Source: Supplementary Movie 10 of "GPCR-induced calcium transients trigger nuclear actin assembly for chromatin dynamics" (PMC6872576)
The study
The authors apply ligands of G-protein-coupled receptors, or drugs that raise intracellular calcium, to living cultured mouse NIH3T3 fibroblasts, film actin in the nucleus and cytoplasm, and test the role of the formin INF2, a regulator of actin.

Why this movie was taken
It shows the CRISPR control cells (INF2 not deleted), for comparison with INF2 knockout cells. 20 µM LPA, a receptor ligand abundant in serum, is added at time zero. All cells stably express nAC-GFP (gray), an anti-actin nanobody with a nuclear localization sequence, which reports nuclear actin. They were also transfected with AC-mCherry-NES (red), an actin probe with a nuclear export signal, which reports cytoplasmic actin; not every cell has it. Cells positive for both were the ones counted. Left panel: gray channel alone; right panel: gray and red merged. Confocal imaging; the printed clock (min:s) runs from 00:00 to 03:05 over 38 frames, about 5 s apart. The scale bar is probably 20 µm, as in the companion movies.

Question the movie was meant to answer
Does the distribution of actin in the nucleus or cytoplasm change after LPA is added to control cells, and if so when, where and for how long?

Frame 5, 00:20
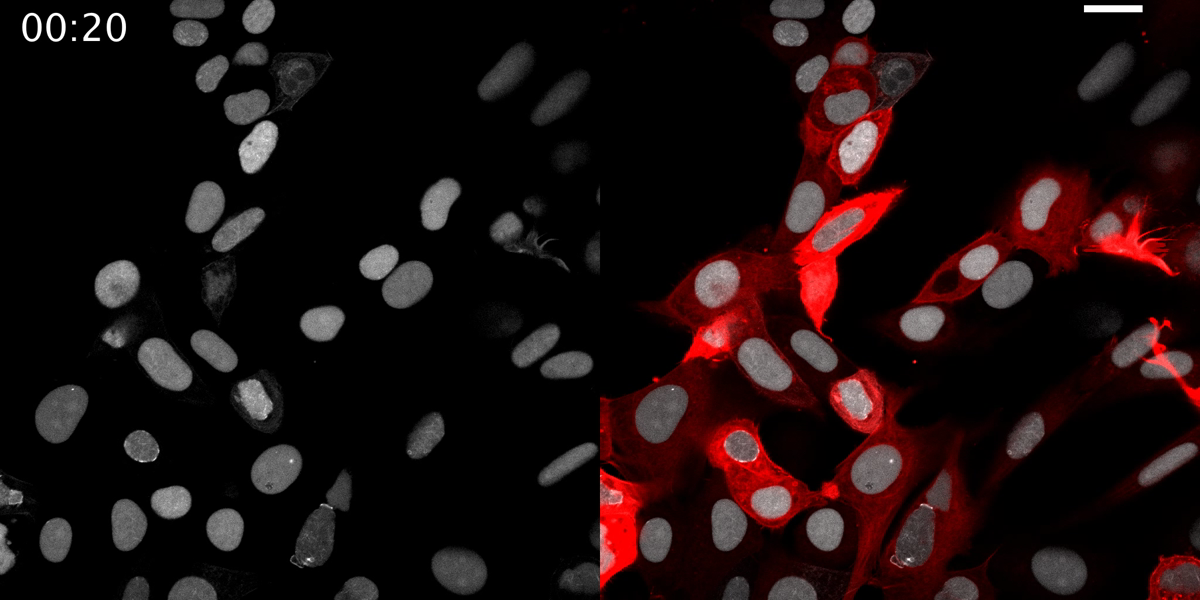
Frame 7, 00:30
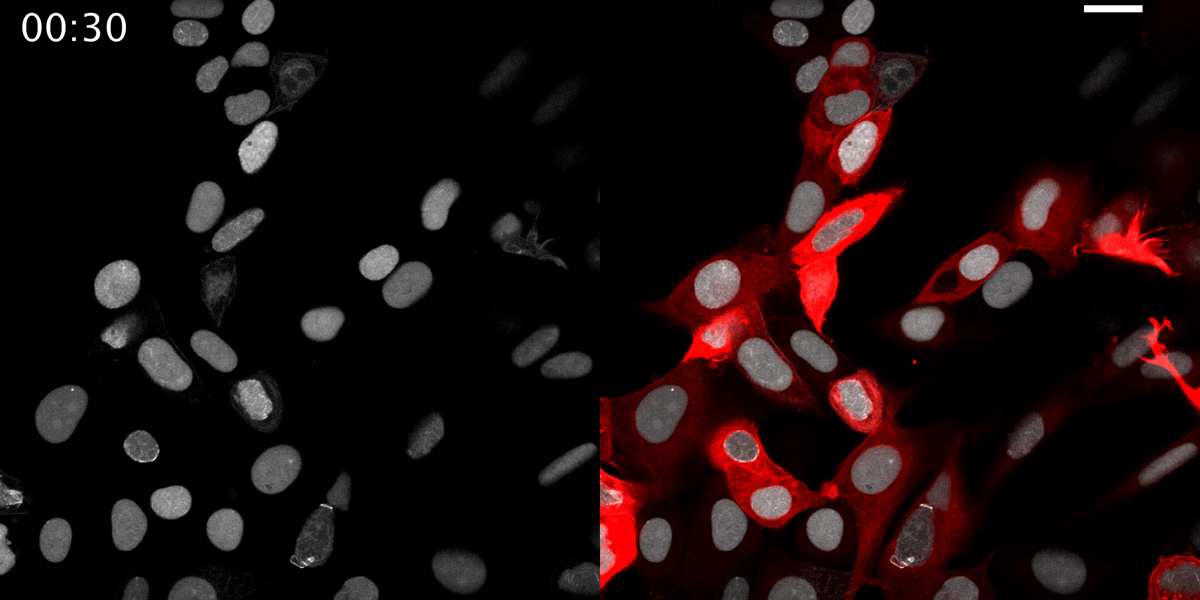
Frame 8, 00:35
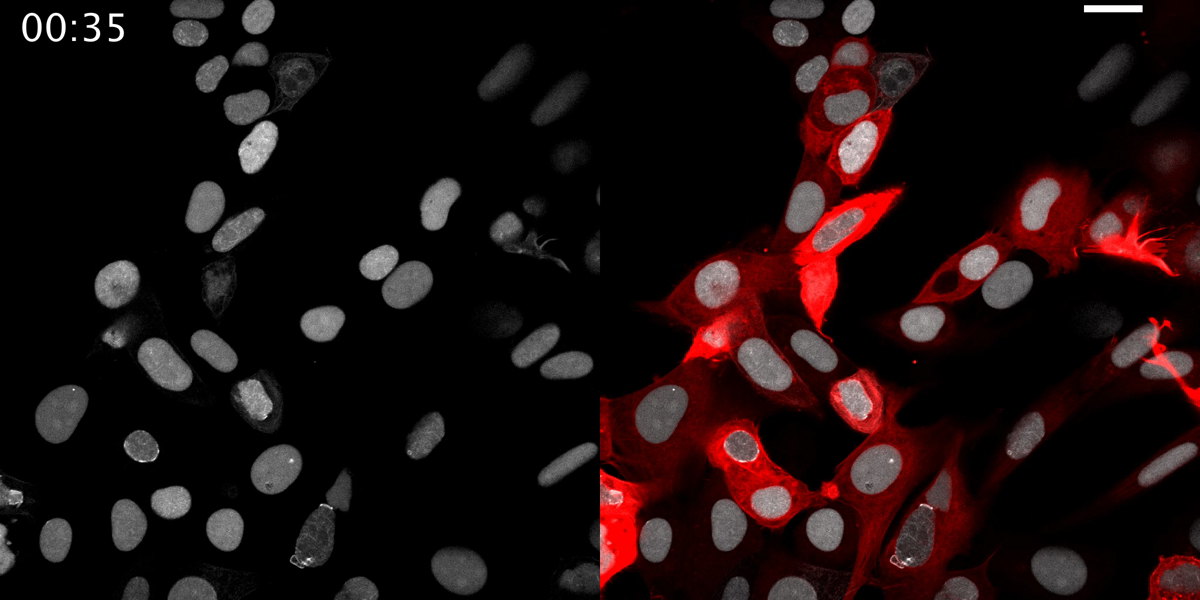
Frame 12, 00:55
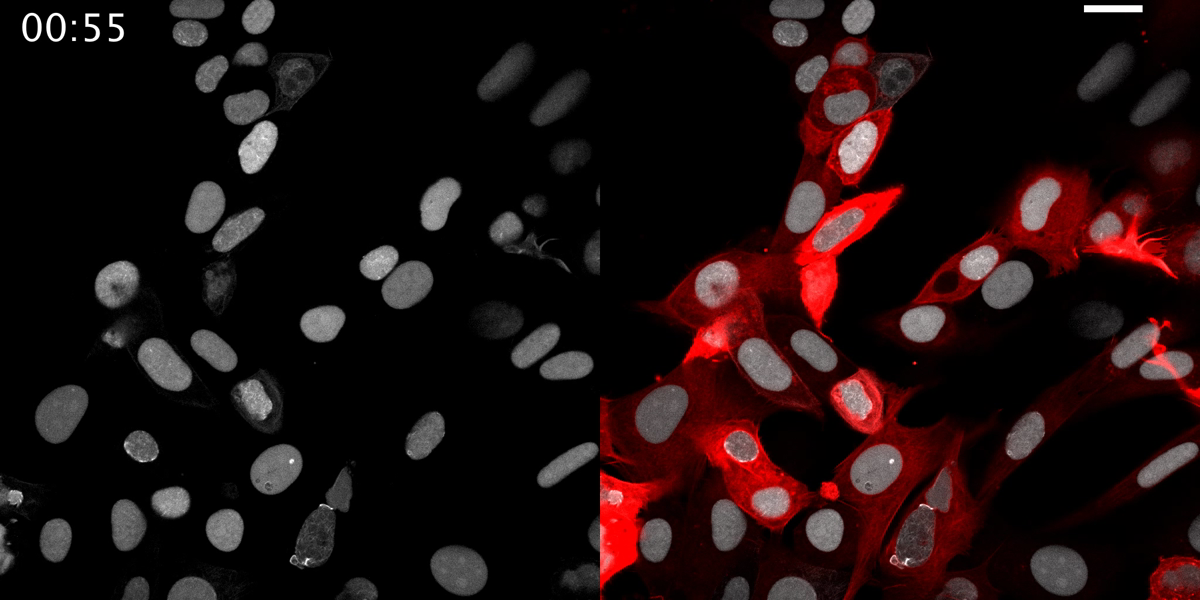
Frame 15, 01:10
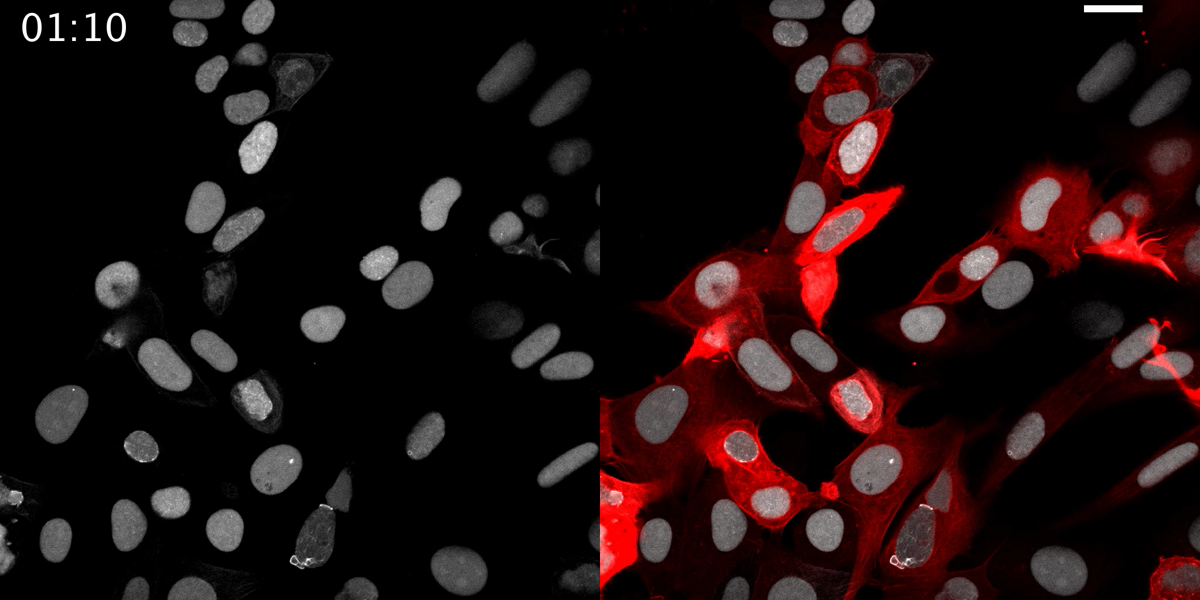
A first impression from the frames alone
Structures in one nucleus run on different clocks: the tip loop keeps brightening while strands and bar are being lost. nAC-GFP strands, the polar bar and patches at the other end appear together at 00:15-00:30. The strands are gone by 02:05 and the bar fades almost to its starting level by 03:05. The tip loop was a faint outline at 00:00, brightens until about 02:10 and is still bright at the end. A single formin pulse with uniform disassembly would make them fade together. Possible explanations are actin protected from disassembly (bundled or capped), a local envelope fold or bleb that collects probe, or material released by strand disassembly being captured at the tip. The loop changes shape with focus, so some of its apparent change is optical, but its brightness trend runs opposite to the bar's across the same focus shifts.

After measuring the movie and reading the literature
Actin signal lingers in one nuclear pouch
In one fibroblast nucleus, actin filaments flashed up by a receptor ligand fade within about two minutes, while the actin-probe outline of a small pouch at the nuclear tip keeps strengthening for most of that time and is still bright when the movie ends.

What cannot be decided comes first. Nothing here shows that the loop is a nuclear bleb, that its signal is filamentous actin, or why it is slow: there is no lamin, DNA, phalloidin, FRAP or z data, and there is one example.

What is seen is solid for that example. After LPA, one control nucleus forms interior strands, a bar at one pole and a patch inside the other. All half-rise at 20 s, peak at 45-55 s and are half gone by 95-120 s. A loop outside the tip starts in the same frame as bar and patch, peaks near 125 s and retains about three quarters at the end. Integrated over its area it levels off at 01:35-01:50 and loses about a quarter after 02:20. It is delayed and slow to clear, not ever-brightening. How slow its onset is depends on the measure (half-rise 30 or 45 s).

Focus was the main worry. I paired frames whose surroundings look alike: between frames 12 and 18 the loop goes from 144 to 194 while the bar goes from 39 to 24, and pairs 13/19 and 15/21 agree. The loop also shrinks, which raises its peak pixels but not its integral. Saturation and bleaching are small.

The likeliest object is a pouch of the nuclear envelope, present beforehand, in a cell with two abutting irregular nuclei. A patch just inside the same pole keeps the ordinary clock, so the cause is local. I first thought the pouch leaked. A better reference shows cytoplasmic probe in it at an intermediate level, as a thin pouch would give, so I withdraw that. Probe accumulating without filaments remains a serious rival, helped by the interior also brightening.

Other evidence is thin or contrary. Of six envelope-associated structures measured, only the loop escapes the common clock, so lasting longer is not a general property of envelope actin. The one measurable bleb elsewhere, in Movie 8, stayed flat, on a nucleus without clear strands. None of five other movies repeats the finding, and the knockout field has no attached pouch to test.

The source paper gives whole-nucleus curves and percentages. Follow-up work gives disassembly in 2-4 min with INF2 and SUN2; another links envelope rupture to nuclear actin through other formins. In the passages read, neither describes a pouch that holds actin after a calcium pulse. This is a lead from one cell, worth a z-stack with lamin and phalloidin.

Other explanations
(a) Focus alone: about 7%. Disfavoured by focus-matched pairs; local tilt not excluded.
(b) Compaction of a shrinking loop: contributes to peak brightness; as full cause about 8%, because the integral also rises (144 to 194 in matched frames 12 and 18).
(c) Probe, or probe bound to monomeric actin, slowly accumulating in a pouch or fold with restricted exchange, without filaments: about 25%. Fits slow filling and emptying and the rising interior. Against: signal stays strongest in the outline and exceeds the nuclear body severalfold (loop up to 255, body ~58).
(d) Cytoplasmic or ER-side INF2 actin around the pouch, seen by escaped probe: about 15%. Against: no red ring on the loop, though red falls under bright gray and colour compression weaken that test.
(e) Bundling that protects filaments: a possible mechanism within the best explanation, untested. The bar and patch are as bright as the loop around frame 10, yet fall on the ordinary clock.
(f) 'Envelope actin always outlasts strands': not a general rule. Another nucleus's rim half-falls at 90 s with strands at 95 s; Movie 8 pole and strands both at 120 s. A small ring at x408 y452 does outlast its strands (100 against 50 s), so a mild version exists in 1 of those 3.

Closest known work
Nearest opened: PMC6872576 (source): same cells, probe and stimulus, transient INF2-dependent filaments from the envelope; timing for whole nuclei only. PMC11549082 (opened, passages): calcium-triggered INF2/SUN2 nuclear actin, disassembly after 2-4 min; no separate clocks or blebs in the passages read. PMC12583611 (opened, passages): envelope rupture precedes nuclear F-actin through DIAPH1/3; different trigger, no lingering bleb wall in the passages read. What is left as new: one pouch retaining probe after the nucleus's own filaments cleared. Abstracts only, not opened: PMC5140269 (calcium-mediated actin reset, INF2 at ER, reversed in minutes), PMC12868199 (INF2-dependent perinuclear rim), PMC10949937 (fascin bundles resist cofilin), PMC13761373 (long-lived, rupture-prone nuclear blebs).

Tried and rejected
Leaky-pouch reading: my first report put red inside the loop at cytoplasmic level, using one dim reference box and frames where the interior mask was sometimes empty; a local ring reference shows it is intermediate, so I withdrew it. Automatic search for late spots: found the loop and bar but also timestamp text, drift edges and static rims, so not used as a negative; its first version gave no output. Second Movie 8 bleb: the fixed box drifts into the nucleus (31 rising to 92, the nuclear level), so unusable. Late rim lines in the cell's second nucleus come and go with focus and were not used. Small free bodies in Movie 11 knockout did not visibly brighten, but are not attached pouches.

